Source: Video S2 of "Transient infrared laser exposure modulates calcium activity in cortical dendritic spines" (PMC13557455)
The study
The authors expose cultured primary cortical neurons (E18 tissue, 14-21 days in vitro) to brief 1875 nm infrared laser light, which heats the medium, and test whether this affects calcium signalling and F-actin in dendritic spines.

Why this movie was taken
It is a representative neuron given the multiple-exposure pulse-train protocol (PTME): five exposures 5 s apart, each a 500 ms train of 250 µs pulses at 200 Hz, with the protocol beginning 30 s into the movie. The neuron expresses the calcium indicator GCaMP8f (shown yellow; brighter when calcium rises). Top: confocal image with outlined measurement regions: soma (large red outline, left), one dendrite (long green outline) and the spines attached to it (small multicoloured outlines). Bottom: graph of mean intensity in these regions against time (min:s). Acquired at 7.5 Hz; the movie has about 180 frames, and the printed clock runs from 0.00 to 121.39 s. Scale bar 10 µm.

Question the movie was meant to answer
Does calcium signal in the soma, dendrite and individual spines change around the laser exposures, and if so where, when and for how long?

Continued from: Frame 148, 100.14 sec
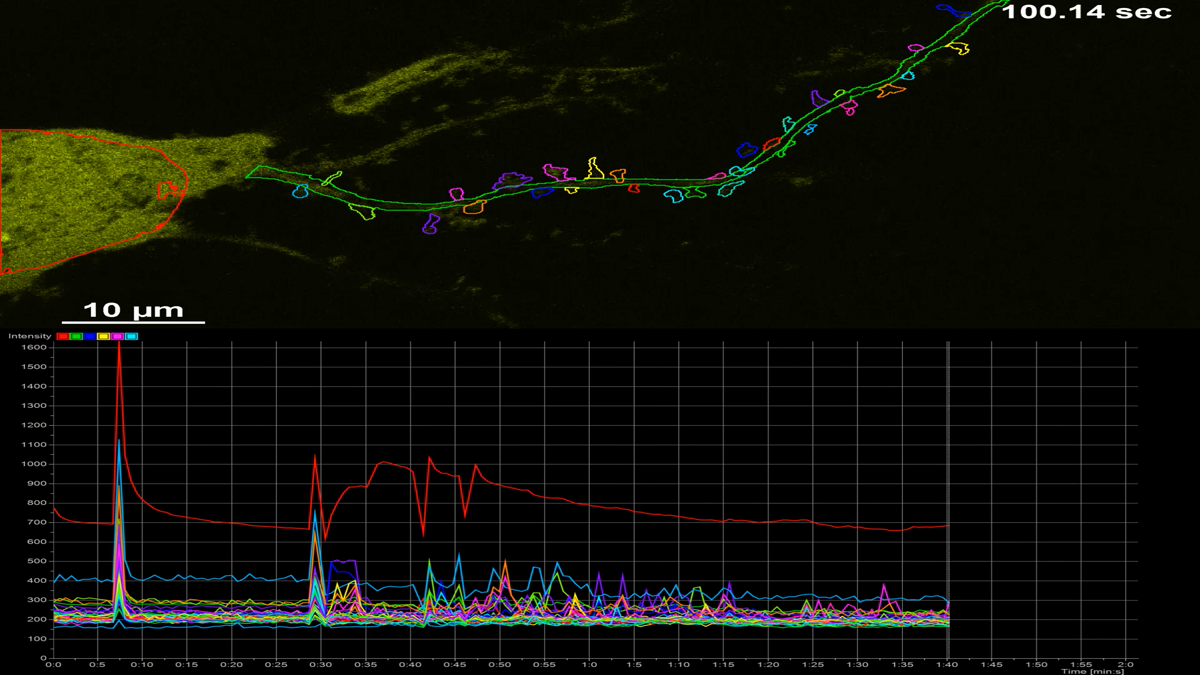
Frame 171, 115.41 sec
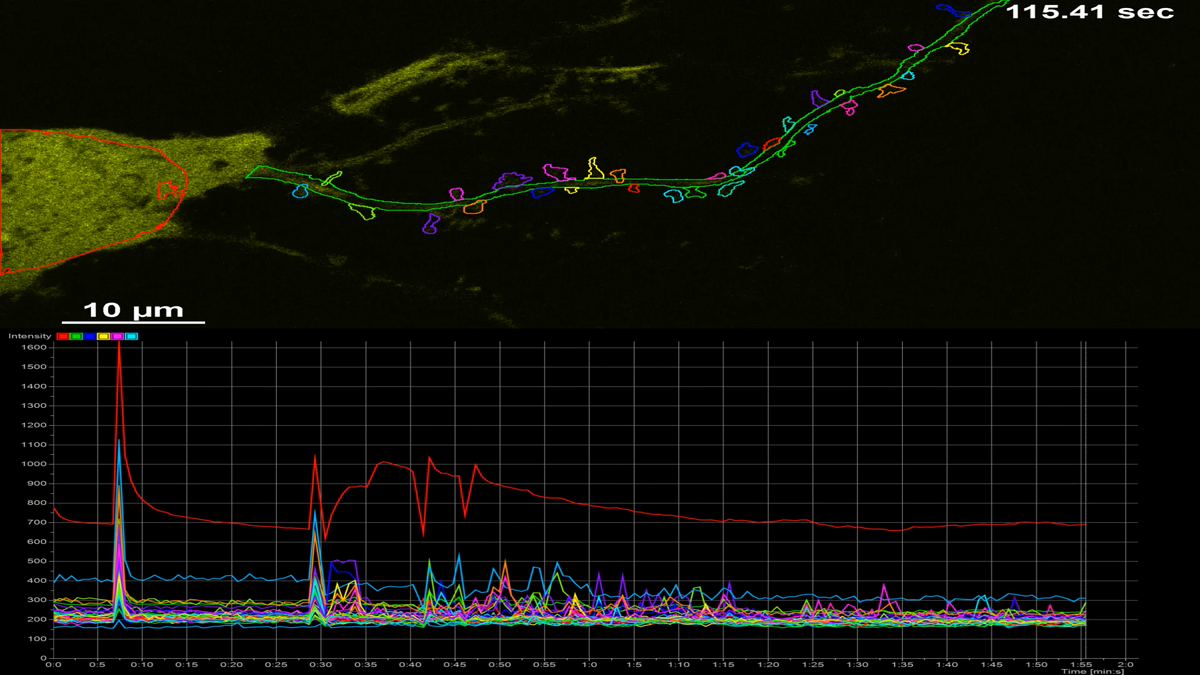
The neuron now holds close to a steady state, with its soma nearly flat and local calcium events continuing at a low rate. Somatic GCaMP8f edges from about 685 to 700 by 109-112 s, then sits near 690. The cytoplasm itself is flat, so the small rise again comes from the former nuclear area and probably reflects slow drift of the optical section.

One spine region rises to about 320 near 104 s, another to about 300 near 107 s, and later rises reach only about 270, barely above flicker. The unmeasured processes are more active: a thin process beyond the thick dendrite brightens at about 110 s and again at the end, and the process above the proximal dendrite flares at 112.1 s. At 114.1 s the base of the thick dendrite, beside the soma, brightens by about 40% and fades over the next few samples. The soma follows none of these. Local synaptic input or store release thus continues more than 60 s after the last train.

No cell-wide burst has appeared since 29 s, so there is no sign of lasting synchronous hyperexcitability; with only two bursts before the laser, the silence could be chance.

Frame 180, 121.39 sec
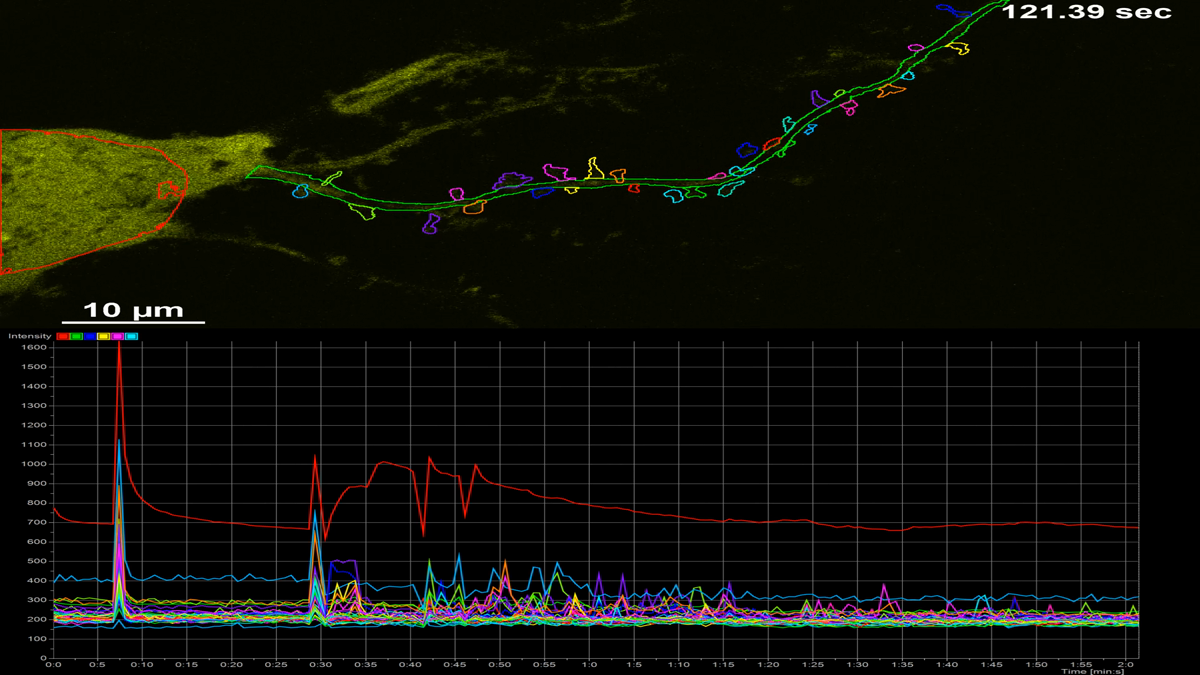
The neuron ends the movie near a steady state, still producing small, local calcium events without a cell-wide burst. Somatic GCaMP8f slips only from about 690 to 675, and the spines stay close to flicker after one small rise to about 285 near 115.4 s subsides. Fine processes below the dendrite brighten at 116.7 s and fade over the next few samples. The thin process above the proximal dendrite and the base of the thick dendrite then flare at 120.7 s; the process dims by the last frame. The soma follows neither, which fits local synaptic input or store release almost 70 s after the last train.

Over the whole movie, two cell-wide bursts preceded the laser by the printed clock. Local events were almost absent before the trains, most frequent during and just after them, and then became sparser without returning fully to baseline, suggesting a laser-associated increase in local activity. The neurites kept their resting section apart from brief displacements around the exposures, but the section through the soma drifted off the nucleus. The soma's return near 667 therefore cannot prove full calcium recovery, and one neuron without a sham exposure cannot establish cause.

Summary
A resting neuron keeps cytosolic calcium low by pumping it out and into the ER. Action potentials raise calcium across the whole cell, while synaptic input or store release can raise it locally. GCaMP8f showed both patterns here.

At 7.3 s, soma, dendrite and many spines brightened together, probably in a spontaneous burst. The dendrite and spines recovered within about 2 s; the soma took about 14 s. A smaller cell-wide rise came at 29.2 s, just before the first train. Around the first, third and fourth trains (30.4, 41.4 and 46.0 s) the whole image dimmed for one sample and the optical section shifted, probably by thermal lensing or brief movement, then returned. Between these dips the soma rose in steps to about 1000-1040 without a cell-wide burst.

Spines and branches then signalled separately at scattered times, most often from 42 to 70 s and more sparsely to the end. The soma declined to about 700 by 79 s and ended near 675.

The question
Yes for timing and place, not for cause. The soma rises after the first four trains, from 667 to 885, 885 to 1010, 965 to 1040 and 940 to 1000; the fifth adds nothing. It declines over about 25 s afterwards (frames 32.37, 40.18, 42.01, 47.19, 54.33). The thick unmeasured dendrite looks as it did at rest between the dips, so much of this rise is probably calcium, though the section through the soma slowly drifted off the nucleus. Spines and neighbouring processes show brief local rises, one sample to about 3 s long, starting at 31 s and peaking at 42-55 s (32.37, 45.33, 54.33, 69.60). The measured dendrite shows no lasting change; its shared rises are those at 7.3 and 29.2 s, with regional flares later.

Two bursts preceded the laser, sampling is about 0.66 s, and there is no sham neuron. The companion movie of one train in another neuron shows the same order: a one-sample dip, a somatic step of about 20%, then decay over tens of seconds. This strengthens the laser link.

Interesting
1. Local events are almost absent before the trains, average about six per sample at 42-55 s and still about two at the end, without somatic rises. Heating may leave glutamate release, network input or store release enhanced. Moderate confidence, because the neurites kept their resting section; the single-train neuron shows only a weaker version. Test with sham exposures, a calcium-insensitive red marker, and TTX, NMDA-receptor or store blockers.

2. Each train adds less somatic signal than the last: about 33%, 14%, 8%, 6% and none, the first perhaps enlarged by the 29.2 s burst. A store that empties, or clearance that strengthens as calcium rises, could do this. In other cortical neurons, infrared pulses raise basal calcium without external calcium [PMC13481085]. Low to moderate confidence. Test with calcium-free medium, store depletion and ER-calcium sensors.

3. Two cell-wide bursts occur in the first 30 s and none in the following 91 s. Synchronous firing may be suppressed while local signalling increases. Low confidence: too few bursts, and the single-train neuron still showed small shared rises after exposure. Test with electrical recording across many neurons, with and without exposure.

